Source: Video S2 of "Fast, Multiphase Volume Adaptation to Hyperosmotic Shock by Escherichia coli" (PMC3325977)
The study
The authors use fluorescence imaging of single living E. coli cells to measure the volume of the cytoplasm and of the whole cell over time when external osmolality is raised.

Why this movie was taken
To follow both compartments of one cell before and during a sucrose shock, in a buffer without osmoprotectants so that active solute uptake is excluded. The cell, stuck to a coverslip in a flow chamber, goes from isosmotic buffer (10 mM Tris-HCl with 150 mM sucrose) to the same buffer plus 620 mM sucrose. Green: EGFP in the cytoplasm. Red: FM4-64, an outer membrane dye marking the total cell. Single-panel overlay made from the raw images of Video S1; the strain is probably YD133 (lacking FimA, FliC and FlgE) with an EGFP plasmid. Images were taken every 1.6 s, alternating between colours; the interval between composites and the moment of shock are not stated. Camera pixels were 80 nm, but movie scaling is unknown. Brightness was adjusted for photobleaching and channel differences, so intensity is not quantitative.

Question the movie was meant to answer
How do the size and shape of the cytoplasm and of the whole cell each behave when external sucrose is raised?

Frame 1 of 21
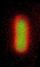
This E. coli cell is two nested compartments. The inner membrane encloses the cytoplasm, here filled with EGFP, and outside it lie the periplasm, the thin peptidoglycan wall and the outer membrane, marked by FM4-64. Cytoplasmic solutes normally draw water in until the stretched wall pushes back, and this turgor holds the inner membrane against the wall. Water crosses the inner membrane quickly, whereas sucrose essentially cannot; it is known to reach the periplasm slowly through outer-membrane porins. Added sucrose should therefore pull water out of the cytoplasm, and the experiment asks whether the wall and outer membrane shrink with it or are left behind. Without osmoprotectants in the buffer, the cell cannot import solutes to win the water back.

The cell looks hydrated and unplasmolysed, probably still in isosmotic buffer. EGFP fills a straight, smooth rod along nearly the whole cell, and FM4-64 surrounds it as a continuous sheath that overlaps it at the flanks, with no local indentation of the cytoplasm. The FM4-64 cap is thicker at one pole than at the other, which could be a small polar periplasmic space, but blur and imperfect alignment of the two colours could also produce it. It is the baseline for judging later gaps.

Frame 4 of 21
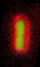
The sucrose shock has just reached the cell, and the cytoplasm is losing water fast. EGFP fills the same broad rod through the first three frames, then by frame 4 occupies one about a fifth narrower and only slightly shorter. Composites are about 11 s apart, but in the raw images of this cell (Video S1) most of the narrowing falls between two EGFP exposures 3.2 s apart, and EGFP brightens as the same protein is packed into less water. Water must therefore cross the inner membrane within seconds.

The FM4-64 outline keeps its original length and width, which leaves an apparent gap along one flank. That gap should not be read as the inner membrane coming off the wall. The colours alternate, and the FM4-64 image here appears to have been taken 1.6 s before the EGFP image, so it probably shows the envelope still swollen just before the shock took hold. Whether the wall and the Lpp-tethered outer membrane shrink with the cytoplasm or briefly lag behind it cannot be decided from this frame.

The lost width is all on one flank, while the opposite flank stays in place, perhaps because that side is held by the coverslip.

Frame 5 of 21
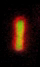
The whole envelope has now shrunk: the FM4-64 sheath is about a fifth narrower and a tenth shorter, and the EGFP-filled cytoplasm is slightly narrower than in frame 4. The flank gap has closed, and FM4-64 again overlaps EGFP along both sides, so sustained lateral detachment is not supported. As water leaves the cytoplasm, turgor falls and the stretched peptidoglycan probably recoils elastically, drawing the Lpp-tethered outer membrane inward with it. In the raw images the envelope reaches this width within a few seconds of the cytoplasm, perhaps trailing it by a second or two.

Both compartments have lost width mainly at the same flank. The retreat there is uneven: the flank bends in from midcell toward the pole with the thinner cap, and EGFP and FM4-64 bend together. Besides recoiling, the wall is therefore probably being pulled inward by the shrinking cytoplasm, because sucrose has had little time to fill the periplasm between them.

Judged from its length and width in the raw images, the cytoplasm has lost roughly a third of its volume. The FM4-64 cap still extends beyond EGFP at one pole, as at baseline, so it is weak evidence for new polar plasmolysis.

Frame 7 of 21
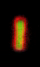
The cell has finished its fast water loss and now holds a shrunken shape. The EGFP-filled cytoplasm keeps almost the same narrow width and has shortened by only a few percent since frame 5, and its estimated volume does not fall further. Some 30 s after the shock, water flow across the inner membrane has probably slowed sharply as the cytoplasm nears osmotic balance with the sucrose outside. Neither compartment regains its original width, and with no osmoprotectants to import the cytoplasm is not expected to.

The FM4-64 envelope looks slightly more even around the cytoplasm along the flank that had drawn in most. Its outer edge shows no clear widening here, partly because the faint background is now cut off; the raw images suggest a gain of a few percent. If real, the wall and outer membrane are starting to relax outward while sucrose and water enter the periplasm through porins.

The cytoplasm keeps the shallow bend along that flank, which the envelope shares, so it is a deformation of the whole cell and not a plasmolysis bay. The FM4-64 cap beyond EGFP persists at the same pole; new periplasmic space there remains possible but unproven.

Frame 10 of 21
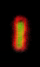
The cytoplasm is now plasmolysing at its poles. Since frame 7 the EGFP-filled rod has shortened by about 5 to 8 percent while the FM4-64 envelope keeps its length. The inner membrane has therefore drawn back along the long axis at both ends, leaving the wall and outer membrane behind. A small dark gap now separates EGFP from the FM4-64 cap that was already thick, and a clearer cap has appeared at the opposite pole. EGFP is dimmer here, but its brightness is steady in the raw images, where the rod shortens as well.

This shortening is not simply more water loss. The envelope is re-widening, by about 5 percent since frame 7, along the flank that had been pulled in, and the cytoplasm widens very slightly with it. From its length and width, cytoplasmic volume stays about constant. Sucrose and water are probably entering the periplasm through porins, which would relieve the inward pull on the wall. As the side wall moves out, the inner membrane apparently stays close to it, so a cytoplasm of fixed volume has to become shorter and fatter, and the periplasm opens at the poles.

Along the flanks, EGFP and FM4-64 still overlap, which suggests that separation is easier at the poles. Plasmolysis at the tips of the long axis has also been seen in E. coli envelope mutants (PMC8386018).

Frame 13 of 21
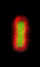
The plasmolysed cell is still changing shape, slowly. The FM4-64 envelope has widened a little further, mainly along the flank that had drawn in, with nearly constant length. The EGFP-filled cytoplasm has widened very slightly and shortened by another few percent. EGFP is somewhat brighter than in frame 10, yet the rod is no longer, which supports real shortening rather than dimming.

The retreat is now uneven between the poles: the cytoplasm holds its place at the end with the thick FM4-64 cap but keeps drawing back at the opposite end, where the cap has grown clearer. Inner-membrane attachment may differ between the two poles.

Because the loss in length is matched by the gain in width, cytoplasmic volume is about constant, and water loss across the inner membrane has probably almost stopped, with concentrated cytoplasmic solutes balancing the sucrose outside. The absence of clear reswelling fits a buffer with no osmoprotectants to import. What still proceeds is probably sucrose and water entry into the periplasm, which lets the wall and outer membrane ease outward. Along the flanks, the two signals still overlap, with no resolved lateral separation.

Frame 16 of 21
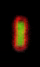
The cytoplasm keeps getting shorter and slightly wider within a slowly relaxing envelope. EGFP has drawn back a little further at the pole where the cap appeared later and not measurably at the other. The step is small, but it continues the same trend and is present in the raw images too. The FM4-64 envelope keeps its length, and any widening since frame 13 is only a percent or two.

Cytoplasmic volume still appears constant, so this is not evidence that water is leaving: the cytoplasm is redistributing a fixed volume as its side wall moves out. The inner membrane probably stays close to the wall along the flanks while it peels back at one pole.

The persistence of both polar caps is informative. If the periplasmic spaces were only a brief lag of the envelope behind the cytoplasm, they should be closing by now, about two minutes after the shock. Instead one keeps growing, probably kept filled by sucrose and water. The cytoplasm shows no clear regain of volume, as expected without osmoprotectants. FM4-64 looks somewhat weaker along the flanks, but its intensity is not quantitative, so this does not show membrane loss or lateral separation.

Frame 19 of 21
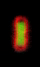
The plasmolysed cell keeps relaxing toward a wider envelope and a shorter, broader cytoplasm. Since frame 16 the FM4-64 outline has widened by about 3 percent along the flank that had drawn in. The EGFP-filled rod has widened with it and shortened by a further few percent, again mainly at the pole whose cap appeared later. EGFP brightness flickers between composites and shifts its apparent ends slightly, but the same trend is clear in the raw images, where brightness is steady.

The cytoplasm has been near osmotic balance since soon after the shock: its estimated volume has changed little, so concentrated solutes probably balance the sucrose outside. A slight regain of volume cannot be excluded.

The smaller cytoplasm also leaves the inner membrane with surplus area. A smooth surface around the EGFP rod would be roughly a quarter smaller than before the shock, whereas lipid bilayers are known to change area by only a few percent. That surplus is probably stored in folds or small protrusions too fine to resolve; the EGFP rod shows no large indentation or separated fragment.

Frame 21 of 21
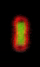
The cell ends the movie plasmolysed, about three minutes after the shock, with its envelope still relaxing. The change since frame 19 is about a percent in the width of the FM4-64 outline and a percent or two in the length of the EGFP rod. Over the whole interval since frame 5, however, the envelope has regained between half and three quarters of its lost width and only part of its lost length. Over the same time the cytoplasm has widened too, and it now ends about a fifth to a quarter shorter than before the shock.

The cytoplasm lost roughly a third of its volume within seconds, and since then its volume has been nearly constant. The growth of periplasm at the poles is therefore mostly a change of shape, together with re-expansion of the envelope, and not continued water loss. No clear reswelling is seen, as expected without osmoprotectants to import.

EGFP stays confined to a sharply ended rod and does not spread into the polar caps, so the inner membrane has apparently remained sealed while it drew back from the envelope there. The wall and outer membrane moving out again without cytoplasmic swelling suggests that they had been pulled in past their resting shape, and that sucrose and water entering the periplasm released them. Thin periplasmic widening along the flanks would be hidden by blur.

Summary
Two compartments with different mechanics respond to the shock. The inner membrane passes water but essentially not sucrose, so the cytoplasm loses water. The wall and outer membrane form an elastic shell that sucrose can slowly enter through porins. EGFP fills a broad rod in frames 1–3 and narrows at frame 4; by frame 5 the FM4-64 envelope has narrowed by about a fifth and shortened by a tenth. The cytoplasm has then lost roughly a third of its volume, within a few seconds. The wall probably recoils as turgor falls and is pulled in with the cytoplasm. From about frame 7 the envelope slowly re-widens, regaining between half and three quarters of its lost width by frame 21. Meanwhile the cytoplasm widens with it and shortens, by a fifth to a quarter from frame 1 to frame 21, opening periplasmic space at both poles. Its volume changes little during this slow phase.

Matching the FM4-64 images to the raw sequence (Video S1) puts the composites about 11 s apart, so the movie lasts nearly four minutes: water loss takes seconds, relaxation takes minutes.

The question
The movie answers clearly for shape and approximately for volume. The cytoplasm first narrows (frames 4–5), then shortens and slightly re-widens (frames 7–21), without recovering its length. It stays a single rod with only a shallow flank bend, shared with the envelope. The whole cell narrows with it, at most a second or two behind, then widens again while nearly keeping its length. The gap along one flank in frame 4 is not evidence of separation, because the FM4-64 image appears to precede the EGFP image by 1.6 s. The two compartments therefore shrink together at first and later separate, with periplasm growing most visibly at the poles. Changes in background and brightness between composites distort single measurements, but the raw images show the same trends. One cell, blur and alternating colours still prevent exact volumes.

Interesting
1. The envelope re-widens while cytoplasmic volume stays low. Turgor cannot be pushing it out, so it was probably pulled in past its resting shape and released as sucrose and water entered the periplasm. I am confident of the widening, but not of the cause. Varying solute size or porin content should change its speed if entry is limiting.

2. Late polar plasmolysis looks like a change of shape at constant volume: the side wall moves out, the cytoplasm broadens with it and must shorten. Shortening and widening are both measured in the raw images; a slight volume regain remains possible. That the inner membrane is held to the wall along the flanks is inferred. Faster, simultaneous two-colour imaging with subpixel outlines of many cells could test it.

3. The poles respond differently: both ends of the cytoplasm draw back by frame 10, but afterwards retreat continues almost only at the pole that began with the thinner FM4-64 cap. Old and new poles may differ in inner-membrane attachment. The asymmetry in retreat is fairly certain, its cause is not, and colour misalignment may explain the initial thick cap. Pole age could be tracked through division before shock, with beads correcting alignment.

